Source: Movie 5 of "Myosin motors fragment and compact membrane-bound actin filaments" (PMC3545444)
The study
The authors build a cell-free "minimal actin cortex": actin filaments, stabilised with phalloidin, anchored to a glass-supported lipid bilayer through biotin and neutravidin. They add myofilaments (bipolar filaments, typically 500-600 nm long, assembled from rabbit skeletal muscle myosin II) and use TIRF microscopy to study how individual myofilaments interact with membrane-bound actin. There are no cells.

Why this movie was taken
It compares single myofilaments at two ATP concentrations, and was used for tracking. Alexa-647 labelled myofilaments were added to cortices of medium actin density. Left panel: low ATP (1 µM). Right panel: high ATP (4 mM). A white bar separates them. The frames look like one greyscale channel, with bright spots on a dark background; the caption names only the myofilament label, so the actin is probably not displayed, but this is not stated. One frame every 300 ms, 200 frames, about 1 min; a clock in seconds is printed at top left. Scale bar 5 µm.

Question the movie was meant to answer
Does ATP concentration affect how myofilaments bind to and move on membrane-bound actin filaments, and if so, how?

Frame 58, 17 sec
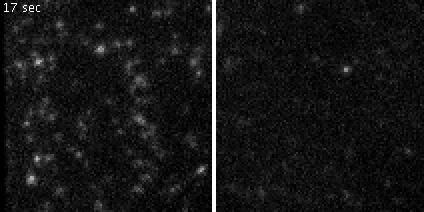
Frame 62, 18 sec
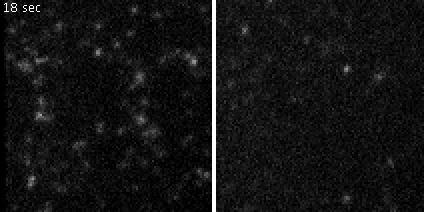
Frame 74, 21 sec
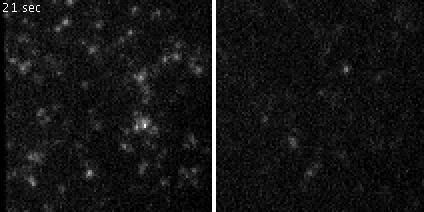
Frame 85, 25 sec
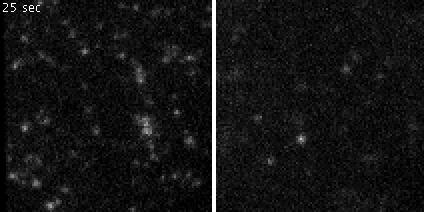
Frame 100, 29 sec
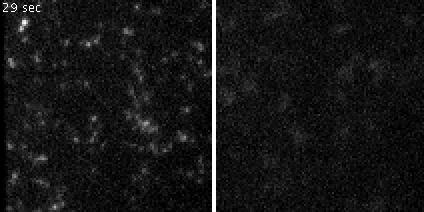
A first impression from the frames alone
Two central myofilament foci creep apart slowly while the chain between them empties. Seen: my notes treated both foci as held in place, but reading their centres across the contact sheets gives a separation of about 3.2-3.3 µm at 16-18 s, 4.0 µm at 21 s, 4.3 µm at 25 s, 4.6 µm at 32 s and 4.8-4.9 µm at 38-40 s. The upper focus shifts up and the lower one down, so stage drift cannot explain it. These are estimates by eye on blurred, changing groups. The rate, roughly 70 nm/s, is far slower than the fast runs elsewhere. Established: with about a second per rigor release and a stroke near 10 nm, myosin travel should be tens of nm/s. Inference: this may be the ATP-limited motor movement the movie was meant to show, hidden in collective creep, with motors heading for opposite filament ends or sorting filaments of opposite polarity. Uneven loss and rebinding at the edges of each group could also shift the centres.

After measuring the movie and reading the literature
Two myosin clusters only seem to separate
Two bright clusters of myosin filaments look as if they slowly move apart, but in the upper one the old spot stays put while a new one lights up further out, and in the lower one individual spots move in mixed directions with no shared outward drift.

First, what counts against my reading. When each focus is treated as one rigid patch, a moving template fits better than a still one: 35 nm/s outward for the upper, 21 nm/s for the lower. Fixed spots that only change brightness explain about 80% of the upper shift but only about 55% of the lower. Actin is not shown, so the cause could not be tested.

The first reader's numbers are right: tracked centres go from 3.3 µm apart at frame 55 to 4.9 µm at frame 140, and the stage hardly moves. The question is whether the clusters moved.

In the upper focus they mostly did not. The original spot is found in 21 of 21 blocks from frame 58 to 138 and moves outward at only 3.6±1.8 nm/s. It loses about half its light at frames 94-95, and from about frame 114 a second, brighter spot lies 0.75 µm further out while the first remains. Averaging the two produces an outward shift. None of the four linked upper spots moves outward at 25 nm/s or more. Translation would have emptied the old place.

The lower focus is less clear. It gains light suddenly at frames 71-74 and contains several spots. Of seven linked without selection, one moves outward and two inward by more than two standard errors; the median is -0.3 nm/s. The same patch artificially moved at 35 nm/s gave a median of 20.5 nm/s, so the test is useful but only partly sensitive. A slow real rearrangement of 10-20 nm/s remains possible (about 45%).

The chain between the foci dips and refills and does not empty steadily. In Movie 1, 0 of 20 focus pairs separate faster than 16 nm/s, though those foci are later and larger.

The paper uses Movie 5 for trajectory numbers and lengths in Fig. 5. Slow motion of a single myofilament is already plotted in Fig. 3, and Fig. 6 simulates about 10 nm/s at 1 µM ATP. The nearest paper I opened, PMC7175421, shows myosin filaments entering clusters and detaching inside them.

I have withdrawn my earlier statement that light returns to the original upper spot: the late spot is about 0.5 µm to the side.

Conclusion: for this one pair, steady creep in opposite directions is not supported. Exchange of brightness between spots is the main cause at about 75%, firm for the upper focus and tentative for the lower. What drives the exchange is untested.

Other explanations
1) Opposite collective motor creep of both foci, about 35 nm/s each (about 7%). For: template fit (upper 35, lower 21 nm/s); the rate is plausible for single myofilaments (Fig. 3C). Against: old upper spot stays for 80 frames; the newer upper spot does not move outward (-8.1±3.7 nm/s; 12.7±2.2 nm/s inward).
2) Slow real rearrangement of the lower cluster at roughly 10-20 nm/s, together with exchange (about 45%). For: template optimum 21 nm/s; fixed-window slope 12 nm/s; about half the lower shift is not explained by fixed sites; outline drifts. Against: linked spots show no common direction.
3) A hop of one myofilament from the inner to the outer upper spot in frames 95-112 (about 25% for that step). For: intermediate maximum at y 72-73. Against: that intermediate track moves inward (-47±7 nm/s) and the old spot stays.
4) Stage drift: excluded. Focus: main blur precedes the interval and cannot create two coexisting spots.
5) Polarity sorting: untestable without actin or polarity labels.

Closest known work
Nearest: PMC7175421 (passages opened). Myosin II filaments on membrane-bound actin, dwell constants about 1-4 s and 12 s; filaments enter clusters and detach at the core with little growth. Same: filament turnover within clusters. Differs: label-free imaging at higher ATP; the passages read do not describe a centroid shift between spots. What is left as new: nothing beyond one example of this measuring pitfall.
PMC3545444 (opened; source): slow directed single myofilaments and focus formation.
PMC5429089 and PMC6171965: search-result openings only, not opened.

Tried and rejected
Stage drift. Repeated frames. Linear creep v steps (guide only). Refilling of the same upper site after frame 155: rejected, different x. Three fully still lower sites: narrowed, since unselected linking finds spots moving both ways. Pairwise null: a gain of 1.35 µm or more in 24% of 67 nearby pairs, weak because trackers hop. Rigid template test went against exchange and is reported. Movie 1 pairs: none comparable. Movie 4: red spot moves steadily from y 44 to 93 px, a visible case of true creep.

